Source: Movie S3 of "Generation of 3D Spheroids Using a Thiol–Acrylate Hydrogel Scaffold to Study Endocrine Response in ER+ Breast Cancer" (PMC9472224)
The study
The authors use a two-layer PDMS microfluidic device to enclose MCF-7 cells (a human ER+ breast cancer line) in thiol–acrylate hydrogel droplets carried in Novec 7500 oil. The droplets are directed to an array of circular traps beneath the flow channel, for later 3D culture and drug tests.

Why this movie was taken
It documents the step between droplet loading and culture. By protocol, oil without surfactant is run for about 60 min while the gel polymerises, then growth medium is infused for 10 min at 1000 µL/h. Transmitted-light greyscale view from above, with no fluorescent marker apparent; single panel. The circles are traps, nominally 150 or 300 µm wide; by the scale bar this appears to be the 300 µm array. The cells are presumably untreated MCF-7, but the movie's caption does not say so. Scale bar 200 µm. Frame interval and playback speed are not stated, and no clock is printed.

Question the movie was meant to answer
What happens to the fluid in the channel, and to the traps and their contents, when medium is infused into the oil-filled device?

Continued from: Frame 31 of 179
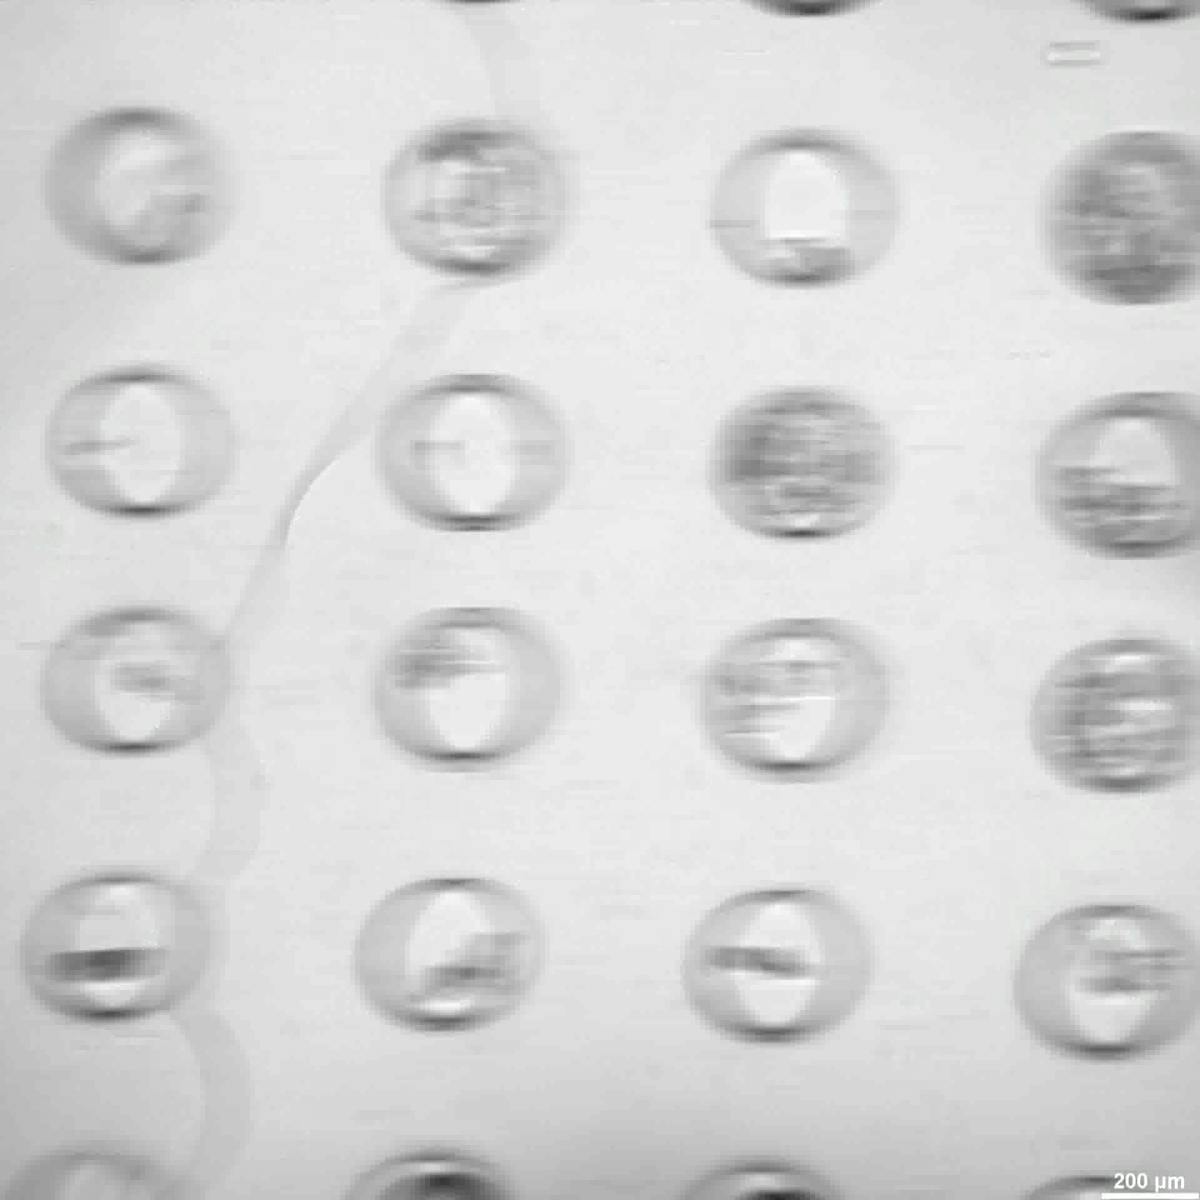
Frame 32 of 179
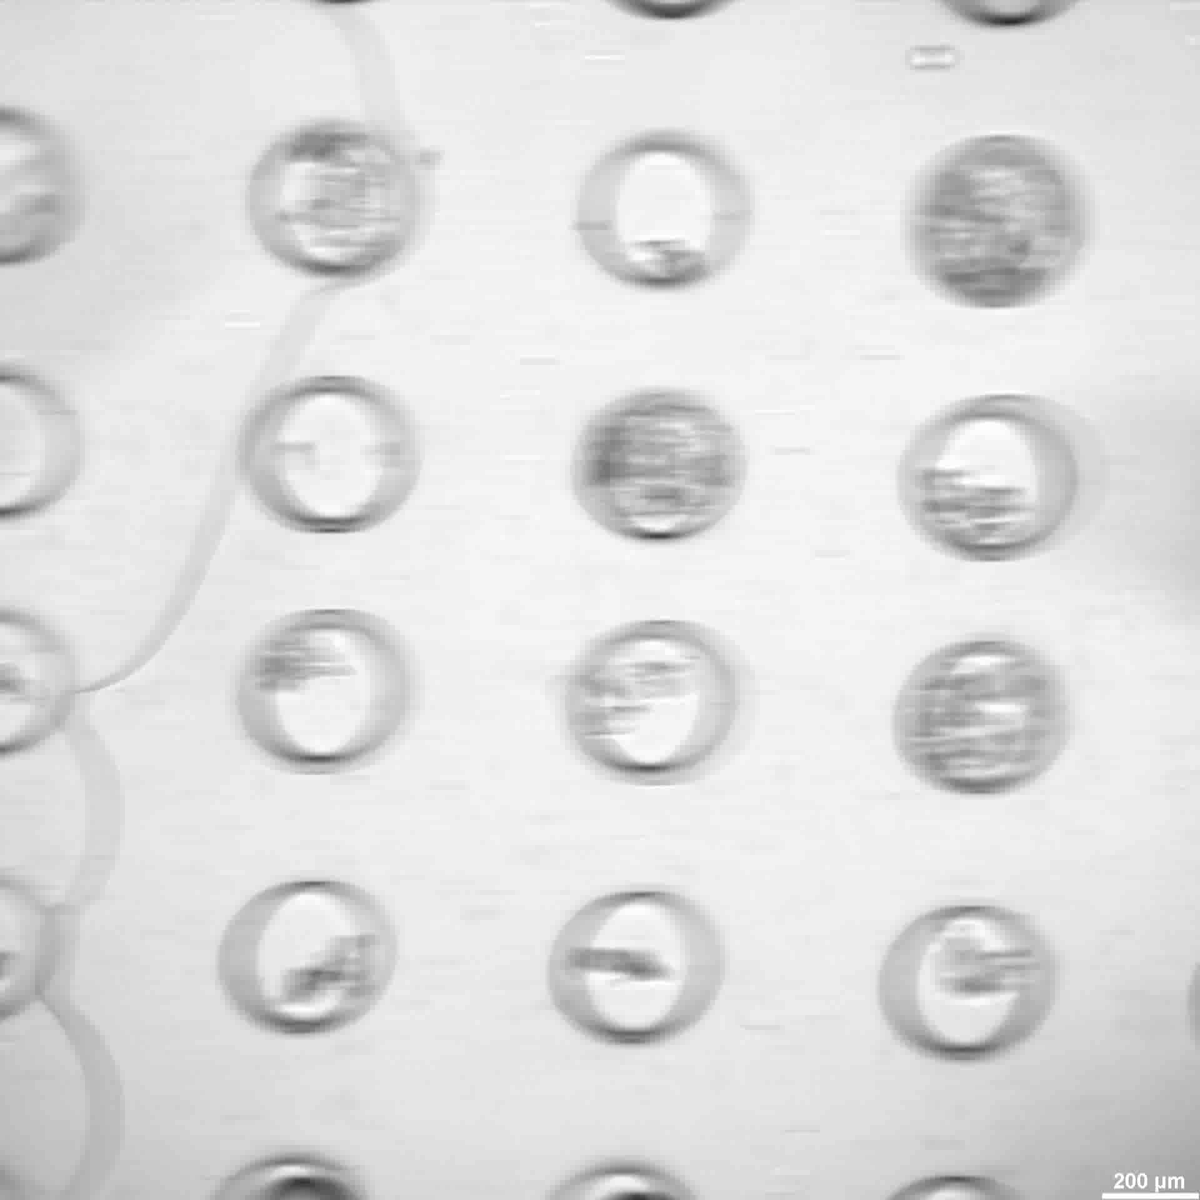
The released medium front is still surging forward, now probably driven by injection pressure as well as interfacial tension. Tension alone would stop at the straight line between the packed trap and the trap two rows below. In the previous frame the freed stretch still lagged behind that line; now its lower part bulges beyond it, about 130 µm further forward relative to the array. It has come up to the near rim of the next column's sparsely filled trap, where it may pin again.

Its lower attachment has slid around the rim to the droplet's leading side, while the segments below hardly move. The inflowing medium thus seems to favour the newly opened gap, so droplets exchange their surroundings one by one.

MCF-7 clumps ahead of the front and in the packed trap beside it keep their arrangement. A dark speck at the packed trap's outer rim could be a cell or debris; blur in the previous frame prevents calling it an escape.

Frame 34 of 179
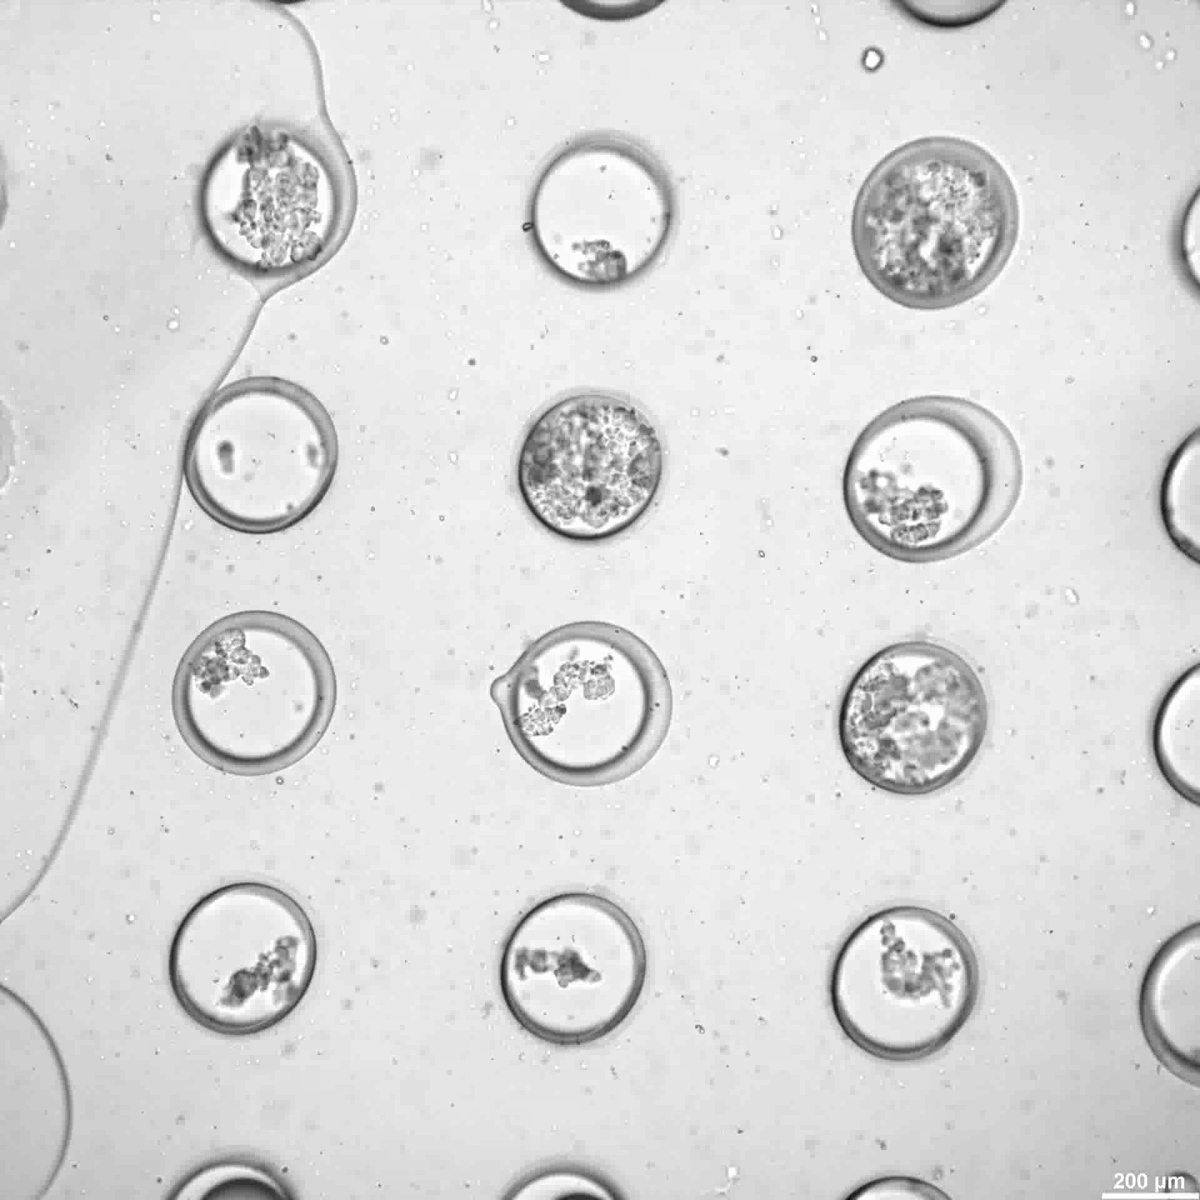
The medium front has released a second droplet, the one at the lower end of the freed stretch (nearest column, third row), and now runs on to the trap below. At that row it has gained about 200 µm on the array, while the stretch below the next anchor advanced only slightly. Losing one anchor thus seems to load its neighbour, so release spreads trap to trap. Ahead, the front now touches and bends slightly against the sparsely filled trap in the second row, probably held by its droplet cap.

The droplet edges left behind look faint, while those facing oil keep dark rims, as expected if medium nearly matches the gel's refractive index. One oil-side droplet keeps a pointed bump that tension would round off in a liquid, so it is probably set gel, unless it is an attached satellite.

With blur gone, MCF-7 clumps show unchanged arrangements. The speck beside the packed trap is no longer evident, giving no support for cell escape.

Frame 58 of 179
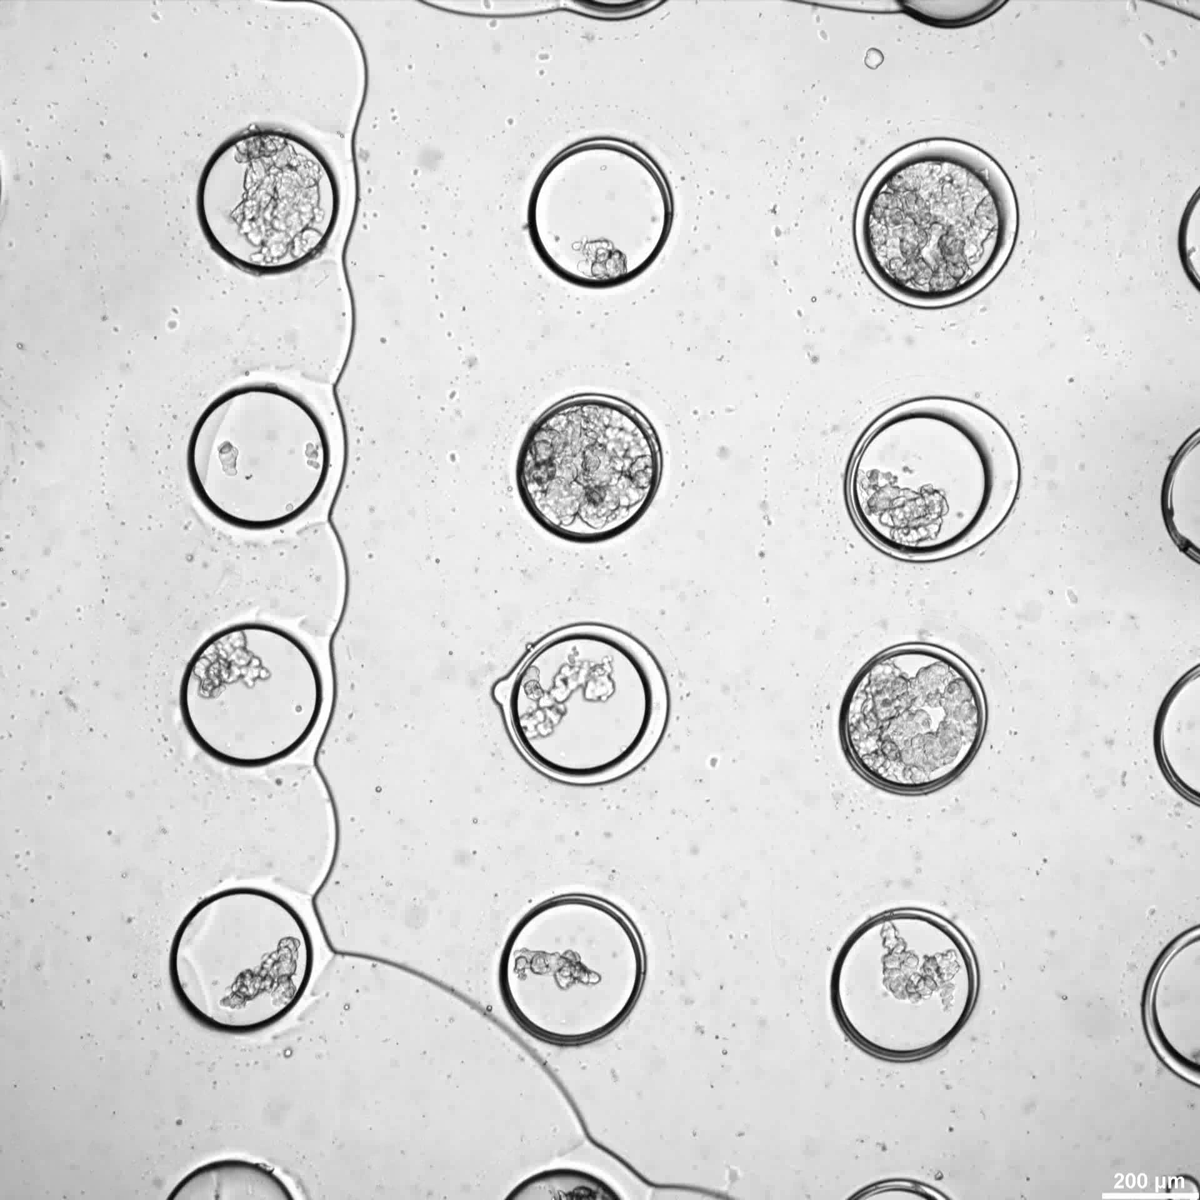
The medium front has swept around a whole column of droplets and is now held on their leading sides, while it outflanks the oil at both ends. With the stage still, it first wrapped the second trap, its lower anchor in the column behind then snapped loose, and it wrapped the third and fourth traps in turn, each engulfed trap bringing the line onto the next, which supports trap-to-trap loading. The upper gaps then advanced only about 5–20 µm from image to image. The lower end did not wait: directly after the fourth trap was wrapped, it leapt to the next column, then cut off the corner behind it by dropping the trap below. Late in the interval another stretch appeared along the traps at the top. Medium is thus probably taking the least-resistance gaps, which could leave oil lingering among pinned droplets.

Where the front passed, the droplets' outer margins disappear on the trailing side, as expected if gel and medium nearly match optically. Short streaks at the rims and new arcs inside two traps may be oil films or gel edges pulling from the wall.

Refocusing darkens the rims and sharpens the cell outlines: MCF-7 clumps keep their arrangement in every swept trap, so engulfment dislodged none.

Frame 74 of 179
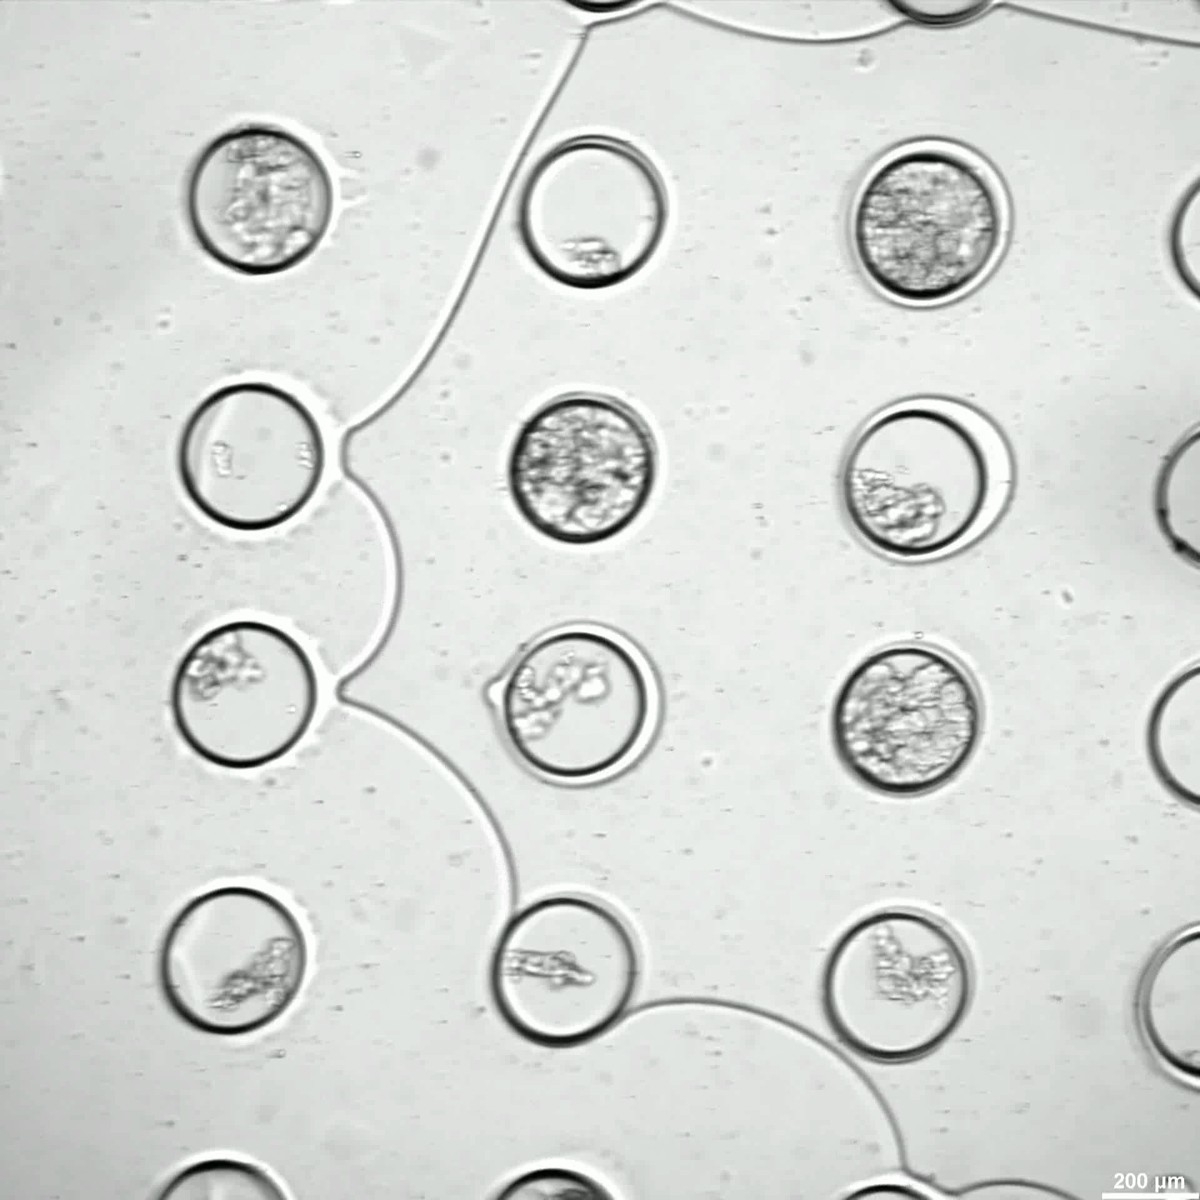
Medium is now closing in on the remaining oil from three sides, through releases that come one after another at different anchors. The front first slipped off the lowest fully visible trap in the swept column, then jumped between traps along the bottom. Next, the two stretches of front near the top joined into one line, probably after losing an anchor just out of view. That line pulled on the packed trap beneath, drew the contact into a sharp cusp and broke free, moving roughly 200 µm into the oil. The neighbours below still hold, with the free segments bulging further between them.

Fine points left on the packed trap's leading rim are probably thin oil remnants or stretched gel edge. Oil still surrounds the middle droplets, so their MCF-7 cells probably wait longest for fresh nutrients.

No clump left its trap. The coarser cell texture reflects focus and the final streaking reflects stage motion, not cell damage.

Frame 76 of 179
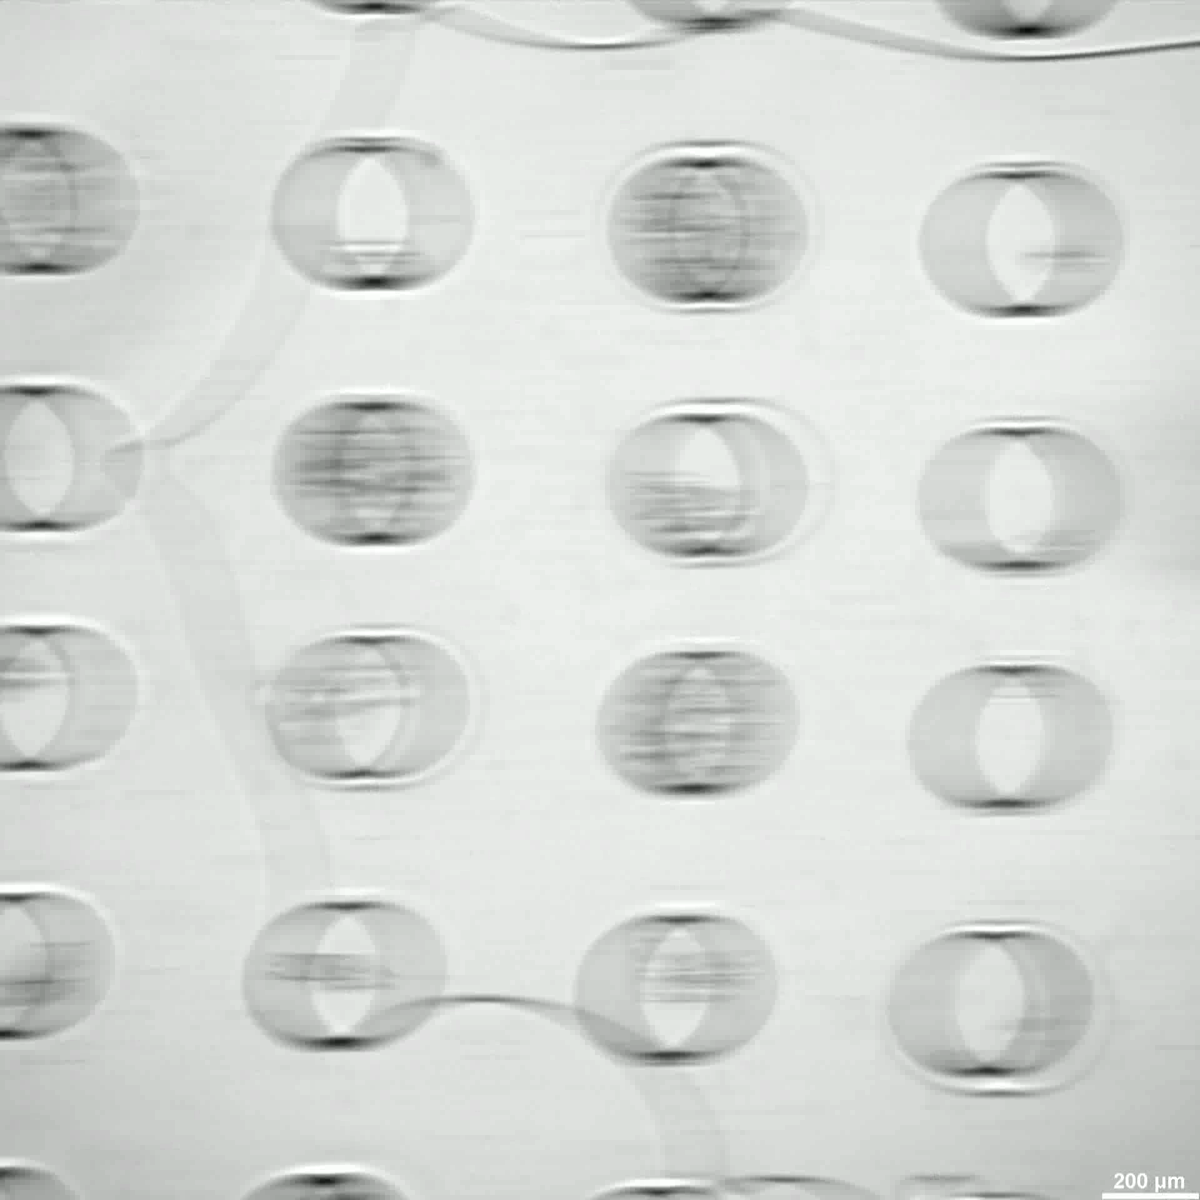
The medium front has let go of another droplet, third down in the nearest column, in a single step between the last distinct image and this one. The stage is moving again, but blur alone cannot explain the change. Relative to the array, the cusp at that trap is gone, and the front now runs directly from the second-row anchor to the fourth-row trap of the next column, about 200 µm further into the oil at the freed row. Its ends barely moved, so this looks like another local release under stored pressure and interfacial tension. The freed stretch has reached the pointed bump on the next droplet, which may become its next anchor.

Along the top, the front continues past a newly visible column whose lower traps are still in oil and look sparsely filled, so the remaining oil extends further than the earlier view showed.

The MCF-7 clumps stay within their traps, including beside the release, though smearing hides individual cells and any small shifts.

